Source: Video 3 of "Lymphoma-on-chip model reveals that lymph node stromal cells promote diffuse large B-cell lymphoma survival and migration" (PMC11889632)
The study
The authors build a chip in which a tubular channel lined with human lymphatic endothelial cells runs through a collagen type I gel. The gel holds human diffuse large B-cell lymphoma cells (line OCI-Ly18), fibroblastic reticular cells from human lymph nodes, or both. They test what the lymph node stromal cells do to lymphoma cell survival and movement.

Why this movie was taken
It appears to be the condition without fibroblastic reticular cells, to be compared with a matching movie with them. This assignment rests on file order and on the visible tracks; no label in the frames names the condition. Lymphoma cells carry CellTracker Deep Red (red); the endothelial cells and gel are not labelled. Confocal time-lapse, single panel. Coloured lines are computed tracks of single cells, from blue (early) to red (late); whole tracks are drawn from the first frame on. The printed clock runs from 0:05:00 to 4:04:59 (h:min:s), about 5 min per distinct image. Scale bar 15 µm. The vessel's position is not marked.

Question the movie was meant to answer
How do individual lymphoma cells move through the gel over about four hours, and how straight are their paths?

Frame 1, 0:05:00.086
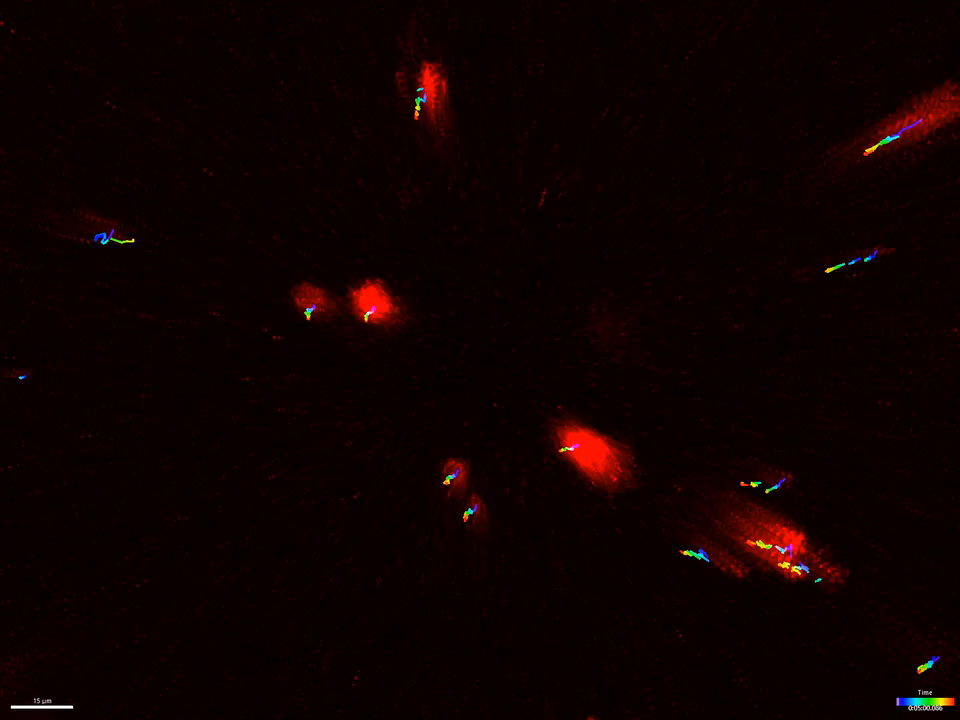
The system is a lymphoma niche reduced to a few parts: OCI-Ly18 B-lymphoma cells suspended in a collagen I gel beside a channel lined with lymphatic endothelium, which is unlabelled here. In lymph nodes, fibroblastic reticular cells supply chemokines, survival signals and a network along which lymphocytes crawl. This movie appears to be the condition without them, so it would probe how far the lymphoma cells move on their own. In collagen, lymphocytes generally migrate in an amoeboid way, using actin flow and myosin contraction to squeeze through pores with little adhesion.

At 5 min, about a dozen CellTracker-loaded cells lie scattered, mostly apart, with a looser group at the lower right. Their retained dye suggests largely intact membranes. The long smears radiate from the centre of the field, so they probably reflect how the volume was rendered rather than polarised cell bodies.

The tracks already show the coming four hours: most cells end within about a cell diameter of where they began, some with small reversals, while one at the upper right takes a straighter path of roughly 15 µm. Many tracks share a heading toward the lower left, so gel or stage drift may contribute alongside weak crawling.

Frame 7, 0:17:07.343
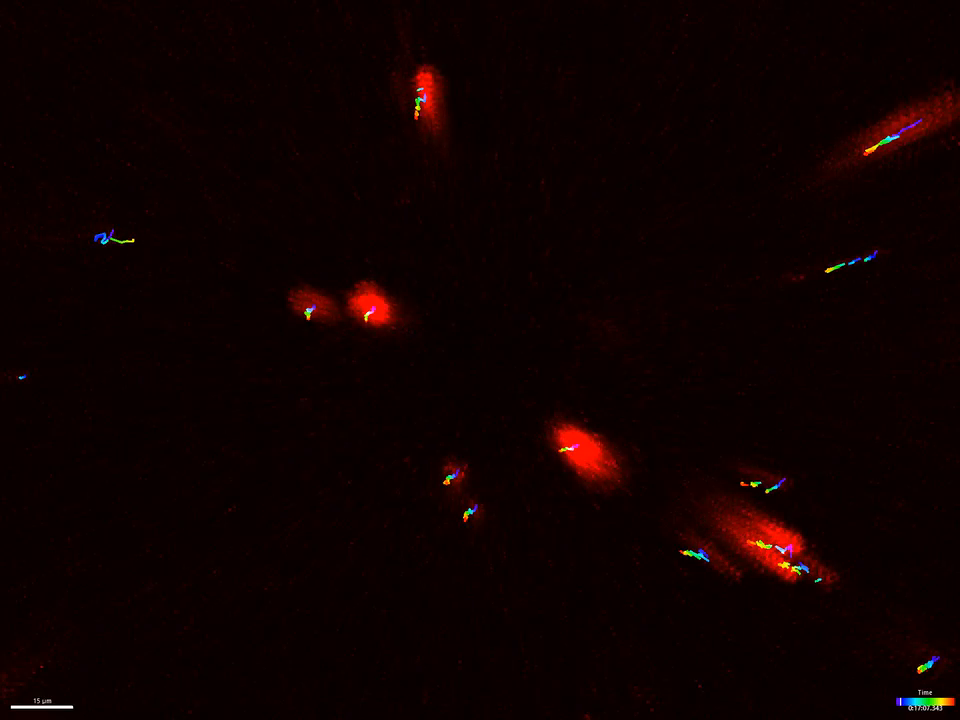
The lymphoma cells barely crawl over these 12 minutes. The brightest cell near the centre shifts by 1–2 µm, or roughly 0.1 µm/min, whereas migrating lymphocytes in collagen commonly cover several µm per minute. The close pair to its left keeps its spacing to within about 0.5 µm, as do the two dim cells below, and no cell pushes past a neighbour or clearly changes shape.

The shifts depend on where a cell lies. The central cell and the loose group move 1–2 µm left, the close pair and the uppermost cell mostly about 1 µm downward, and the upper-right cell's inner end reaches about 5 µm toward the field centre along its smear. Such a coordinated, partly converging pattern is hard to explain by independent amoeboid crawling, so gel settling or a depth change seen in perspective probably carries the cells together, though a common guidance cue is not excluded. With little stromal guidance or chemokine drive, these cells may simply be idling in the collagen pores.

CellTracker signal changes in opposite senses: the dim far-left cell fades from view and the upper member of the lower pair loses about half, while the loose group gains about 30%. This fits a depth shift better than cell death or bleaching.

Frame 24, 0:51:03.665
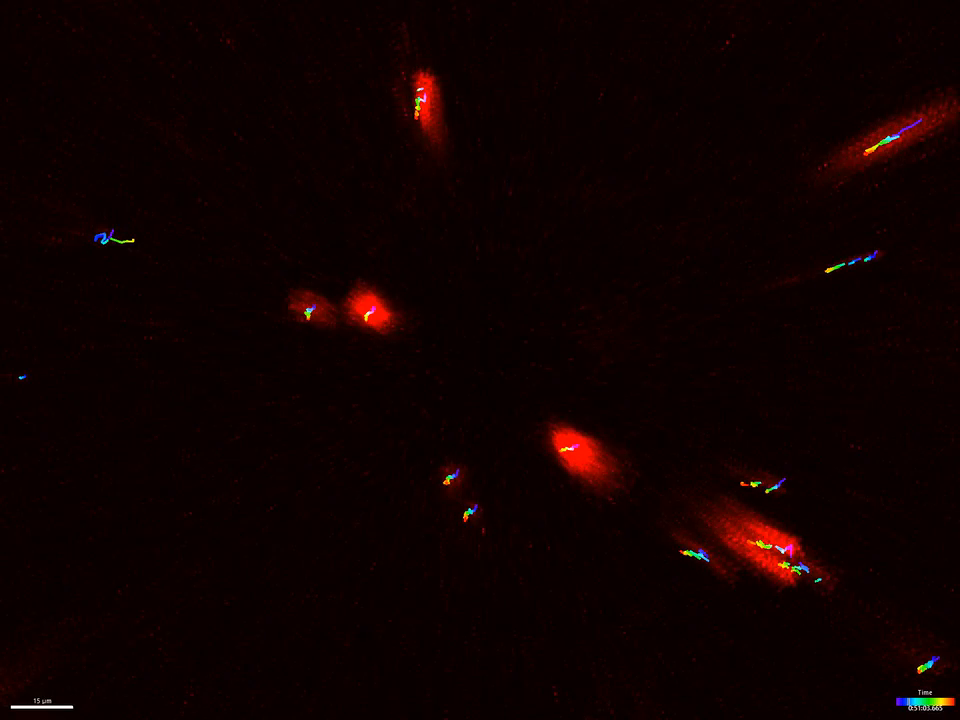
Most lymphoma cells stay almost in place for these 34 minutes. The brightest cell moves about 1.7 µm leftward, the uppermost cell about 2 µm downward and the close pair about 1 µm downward, averaging below 0.1 µm/min, while the close pair keeps its spacing. No cell visibly rounds up, divides, fragments or sends out a lasting protrusion. These cells are probably held in collagen pores with too little polarised actomyosin activity to push through. The missing stromal cues are one possible cause, but this movie alone cannot separate that from low intrinsic motility or confinement by dense gel.

The bright cells keep their CellTracker, so their membranes are probably still intact. In the lower pair, the upper member fades to about a quarter of its first signal while other cells hold theirs or gain, so movement out of the imaged depth is likelier than loss of dye, though not proven.

The upper-right cell shifts most, its signal sliding about 4–5 µm toward the field centre. This needs caution as a sign of crawling: the slide runs along that cell's rendering smear and agrees with the smaller inward and downward shifts of the other cells, so a shared depth change may mimic directed migration.

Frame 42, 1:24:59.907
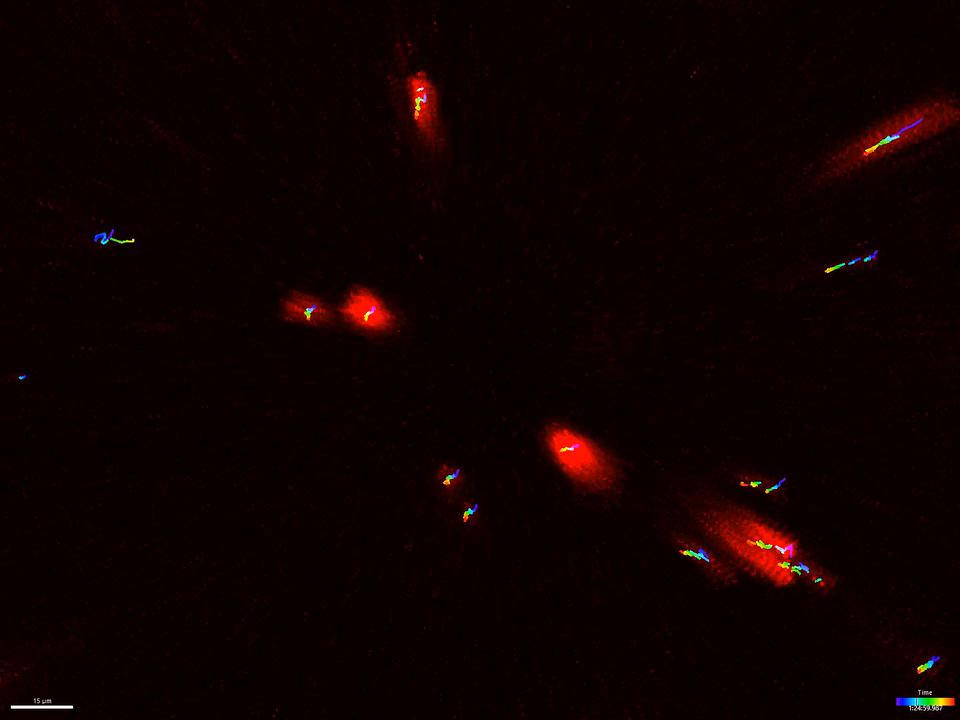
The lymphoma cells remain arrested over this 34-minute stretch. The close pair, the uppermost cell and the bright central cell each shift only about 1 µm leftward, roughly 0.03 µm/min, and their spacing hardly changes. Such a small, shared shift supports slow drift of the gel or stage and leaves almost no displacement that any cell clearly made itself.

Migrating lymphocytes in collagen typically pause for minutes and then move again. No visible cell has made such a run by 85 minutes, so this looks more like sustained arrest than a brief pause. Probably the cells lack the polarised actin flow needed to squeeze through the pores, although small shape fluctuations would be lost in the rendering blur.

CellTracker persists, but earlier notes leaned on it too heavily: the dye binds cell proteins, so it argues against gross rupture without proving that a motionless cell is healthy.

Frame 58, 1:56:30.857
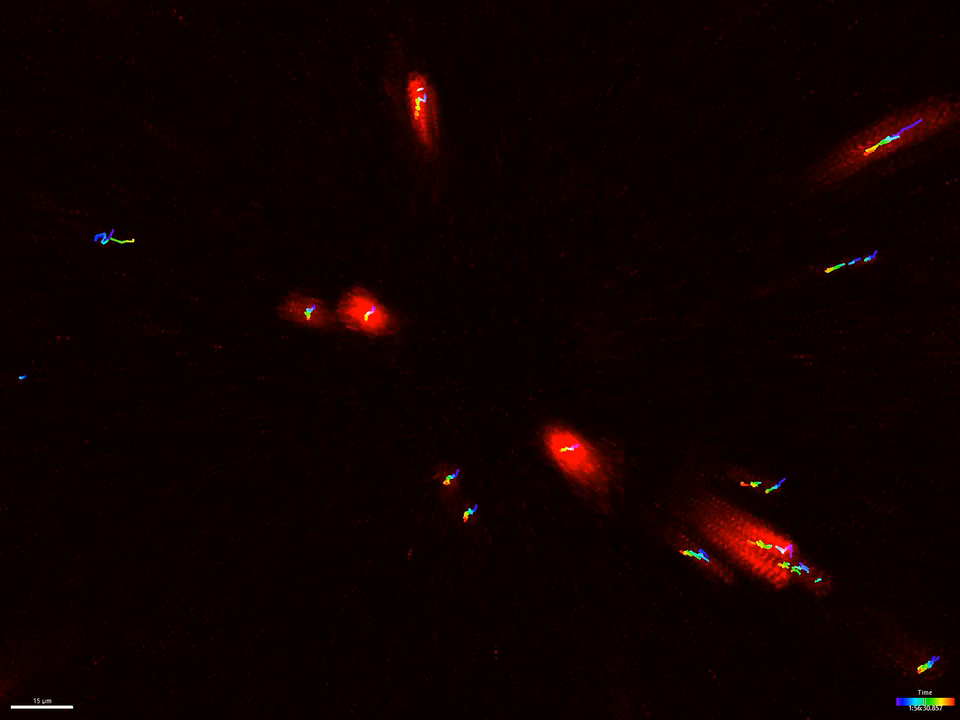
The lymphoma cells stay arrested through these 31 minutes. The close pair shifts by about 0.6 µm, mostly downward, the bright central cell by about 1 µm to the left, the uppermost cell by about 1 µm downward and the upper-right cell by 1–2 µm toward the field centre. These shifts are small beside a cell diameter, fit the same shared drift and convergence, and leave neighbours in nearly the same arrangement, so no cell clearly shows displacement of its own.

Across the first two hours the shared shift has slowed, from roughly 0.06 µm/min in the first 12 minutes to about 0.02 µm/min now. A shared slowdown fits a gel or chip settling after mounting or warming better than independent crawling, although a gradual loss of cell motility is not excluded. The cells probably stay where the collagen set around them, without enough polarised contractility to move between pores.

No cell visibly divides or fragments, but with about a dozen cells and lymphoma cycles that usually last a day or more, two hours says little about growth or survival.

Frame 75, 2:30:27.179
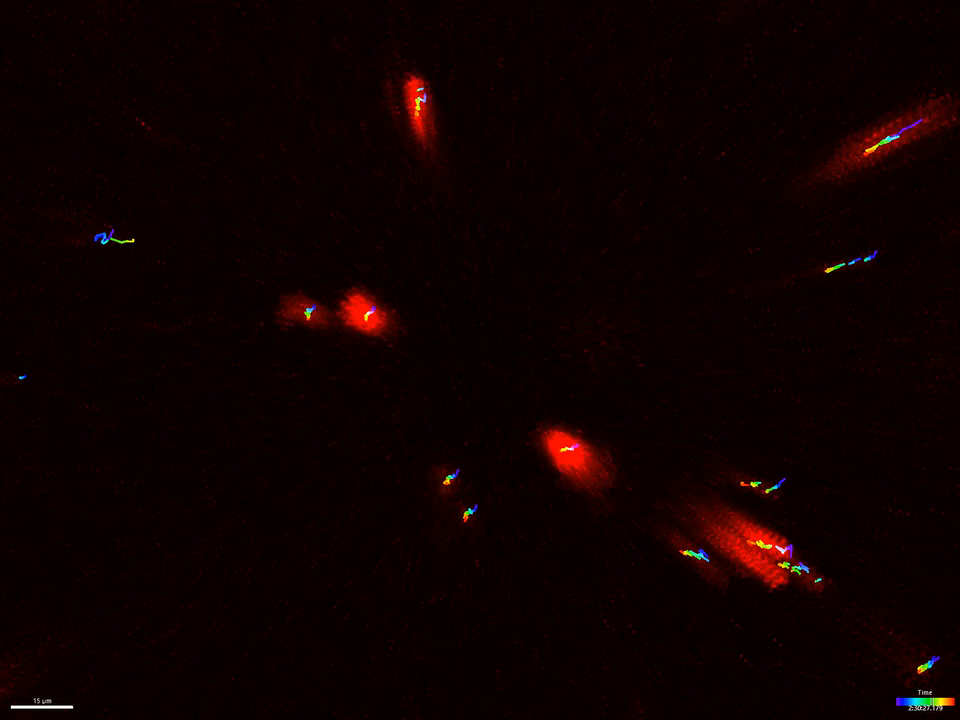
The lymphoma cells remain arrested for these 34 minutes. The close pair, the uppermost cell and the bright central cell each shift by about 1 µm or less, again mostly leftward, and the loose group keeps its arrangement. No cell makes a run, divides or breaks up, so by 2.5 hours this looks like a stable state, with cells probably lodged in collagen pores and little polarised force to leave them.

This limits what the paths can say about straightness. When a cell's own displacement is near zero, a straight track can come from slow drift and a tangled one from localisation error, so neither shows persistent or random crawling unless the shared motion is subtracted.

The first note's dozen cells may also be an overcount: several tracks are short, broken segments over dim or invisible bodies, so one faint cell may be counted more than once.

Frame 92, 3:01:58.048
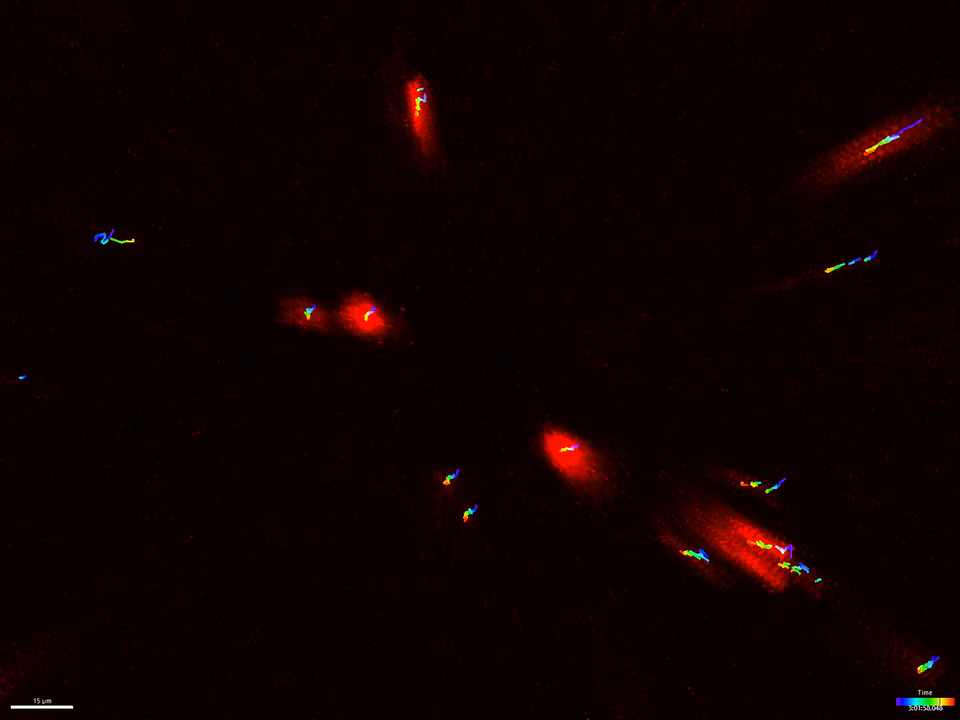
The lymphoma cells remain arrested through the third hour, and the shared shift is now slow but has not stopped. The close pair and the bright central cell move by about 0.5 µm, the uppermost cell by about 1 µm downward, and the loose group keeps its layout. The upper-right cell slides a further micron or two toward the field centre. Because this follows its own smear and continues the inward trend of the other outer cells, a shared depth change or compaction of the gel is likelier than crawling.

The timing limits the possible causes without settling them. No cell made a clear run even early on, so there is no sign of motile cells being slowed gradually by light or failing culture conditions. Stress from loading, gel casting or the first exposures could still have stopped them before a run was seen. Low intrinsic motility, tight collagen pores or missing chemokine and adhesion cues would also explain the arrest. Fibroblastic reticular cells supply such cues in lymph nodes, but this movie alone cannot tell whether they would release these cells.

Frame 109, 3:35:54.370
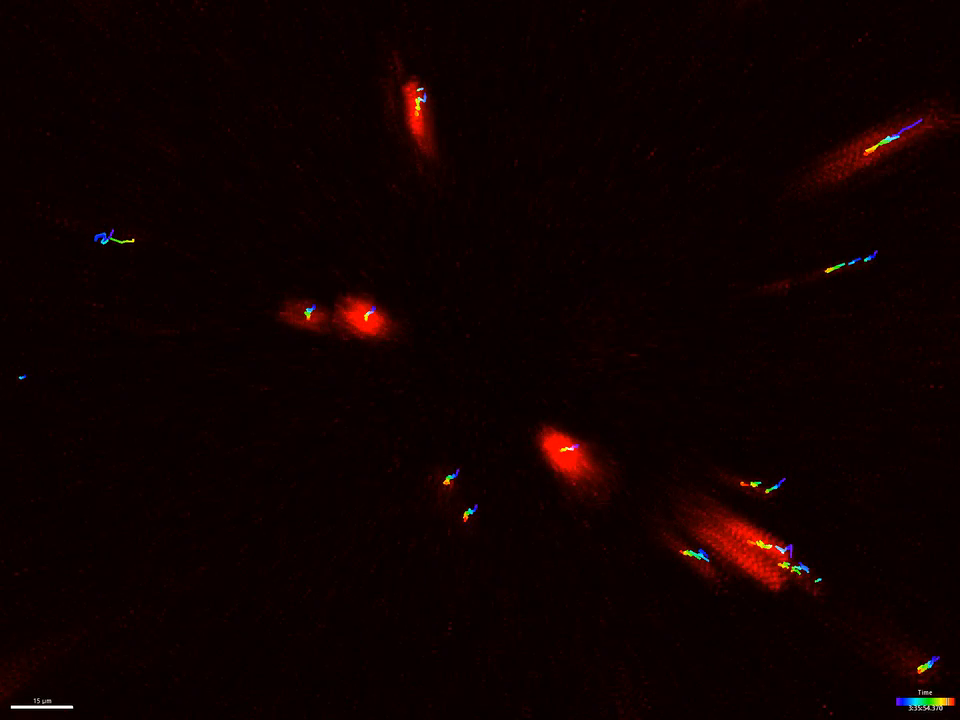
The lymphoma cells stay arrested for another 34 minutes. The bright central cell and the close pair shift by about 0.6 µm, little more than their wobble between time points, and the loose group keeps its layout. The upper-right cell continues its inward slide by a micron or so along its smear. That steady creep, at about 0.04 µm/min and in step with the slight convergence of the other cells, fits a slow shared shift better than lymphocyte crawling, which usually comes in runs and turns.

The close pair adds one point. Its members lie about 14 µm apart, roughly a cell diameter, so they may nearly touch. Over 3.5 hours their spacing has shrunk by only about 1 µm, no more than the general convergence would give. Motile B cells often meet, cluster and part again. This near constancy probably means that each cell is held by the surrounding collagen or that the two adhere weakly; the blur hides any contact.

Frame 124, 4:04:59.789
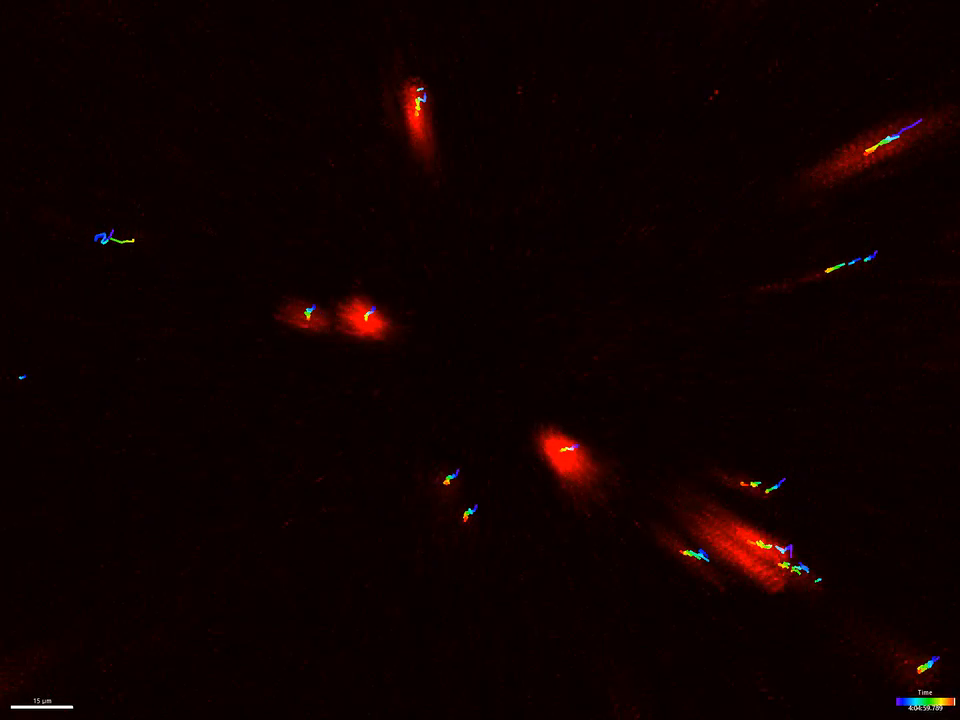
The lymphoma cells finish the movie as they began, essentially arrested. Over these last 29 minutes the bright central cell, the close pair and the uppermost cell shift by less than about 0.5 µm, near their usual wobble, and no cell makes a run, divides or breaks up. The upper-right cell alone still creeps 1–2 µm inward. The well-seen cells largely keep their CellTracker signal, which argues against gross rupture but does not prove health.

Over four hours, the close pair and the central cell end about 5–6 µm from their starts and the uppermost cell and the loose group about 7–8 µm, all under a typical cell diameter. That averages 0.02–0.03 µm/min. A shared shift of about 5 µm to the left and down, with a convergence of 6–7% toward the field centre, accounts for all but about 1.5 µm of these paths, and for most of the upper-right cell's longer one. The collagen therefore probably holds these cells while they generate too little polarised force to leave their pores, but cell and gel contributions cannot be separated fully.

The far-left track also ends toward the field centre. Its cell is too dim to follow, so weak crawling there is not excluded, though the shared convergence may contribute.

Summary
OCI-Ly18 lymphoma cells sit in collagen I, apparently without fibroblastic reticular cells. Lymphocytes in such gels can crawl by actin flow and myosin contraction, but the cells here show no clear run between 5 min and 4 h 5 min. Most well-seen bodies end about 5–8 µm from their starts, under a cell diameter. About 40% of the shared shift occurs by 51 min; it then slows steadily but never quite stops.

One shared motion explains most of this. A shift of about 5 µm to the left and down, plus a 6–7% convergence toward the field centre, leaves no more than about 1.5 µm of separate movement for any of seven measured cells. Gel settling, compaction or a depth shift in a perspective view would produce it without crawling. The cells probably stay lodged in the matrix, with too little polarised force to leave. No clear division or fragmentation is seen, and retained CellTracker does not prove health.

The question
The movie answers this partly. It shows little net movement, 0.02–0.03 µm/min for most well-seen cells, and the intermediate frames show no excursion and return. The longest track, about 15 µm at the upper right, follows that cell's own smear, and its body slides inward most in the first 50 min, as the shared motion predicts.

Straightness is not answered. Shared motion can make a track look straight, localisation error can make it look tangled, and some tracks are broken. In other B-lymphoma lines, maximum distance travelled separated motile from non-motile cells better than track length did (PMC9763939).

The paper's other movies help. The same cells appear in its companion movie with transmitted light, where a dark boundary, probably the channel wall, lies between the uppermost cell and the close pair and also shifts a few µm left and down. No spread stromal bodies are seen there, which supports the condition assigned here. In the tracked movie that appears to include fibroblastic reticular cells, one lymphoma cell reverses and then travels about 29 µm in the last 80 min or so, about 0.35 µm/min. Such a run would have been noticed here, but one mover in one field cannot show that stroma caused it.

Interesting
1. Inward convergence. The gel may be compacting, perhaps pulled by the unlabelled endothelium, or the sample may be shifting in depth. I am confident of the pattern, though one lower-right track fits poorly. Opposite brightness changes favour a depth shift, but compaction is not excluded. Embedded beads, collagen reflection imaging and a cell-free gel would separate these.

2. A stable close pair. Two cells go from about 15 µm to 14 µm apart, a change close to that expected from the general convergence. They could be adherent, recent daughters or simply trapped side by side. Contact is not resolved. Membrane labelling, adhesion blockade and imaging from before a division would test this.

3. Selective fading. The upper cell of the lower pair falls to about a quarter of its signal by 51 min and the dim far-left cell nearly vanishes, while the loose group brightens by over a third and the uppermost cell also brightens. The companion movie shows the lower pair strongly labelled at time zero, when the close pair is barely visible, and the reverse at 5 min. A shift in imaged depth is therefore likelier than bleaching or dye loss from stressed cells, though neither is excluded. A viability dye, a stable nuclear reporter and a deeper image stack would help.

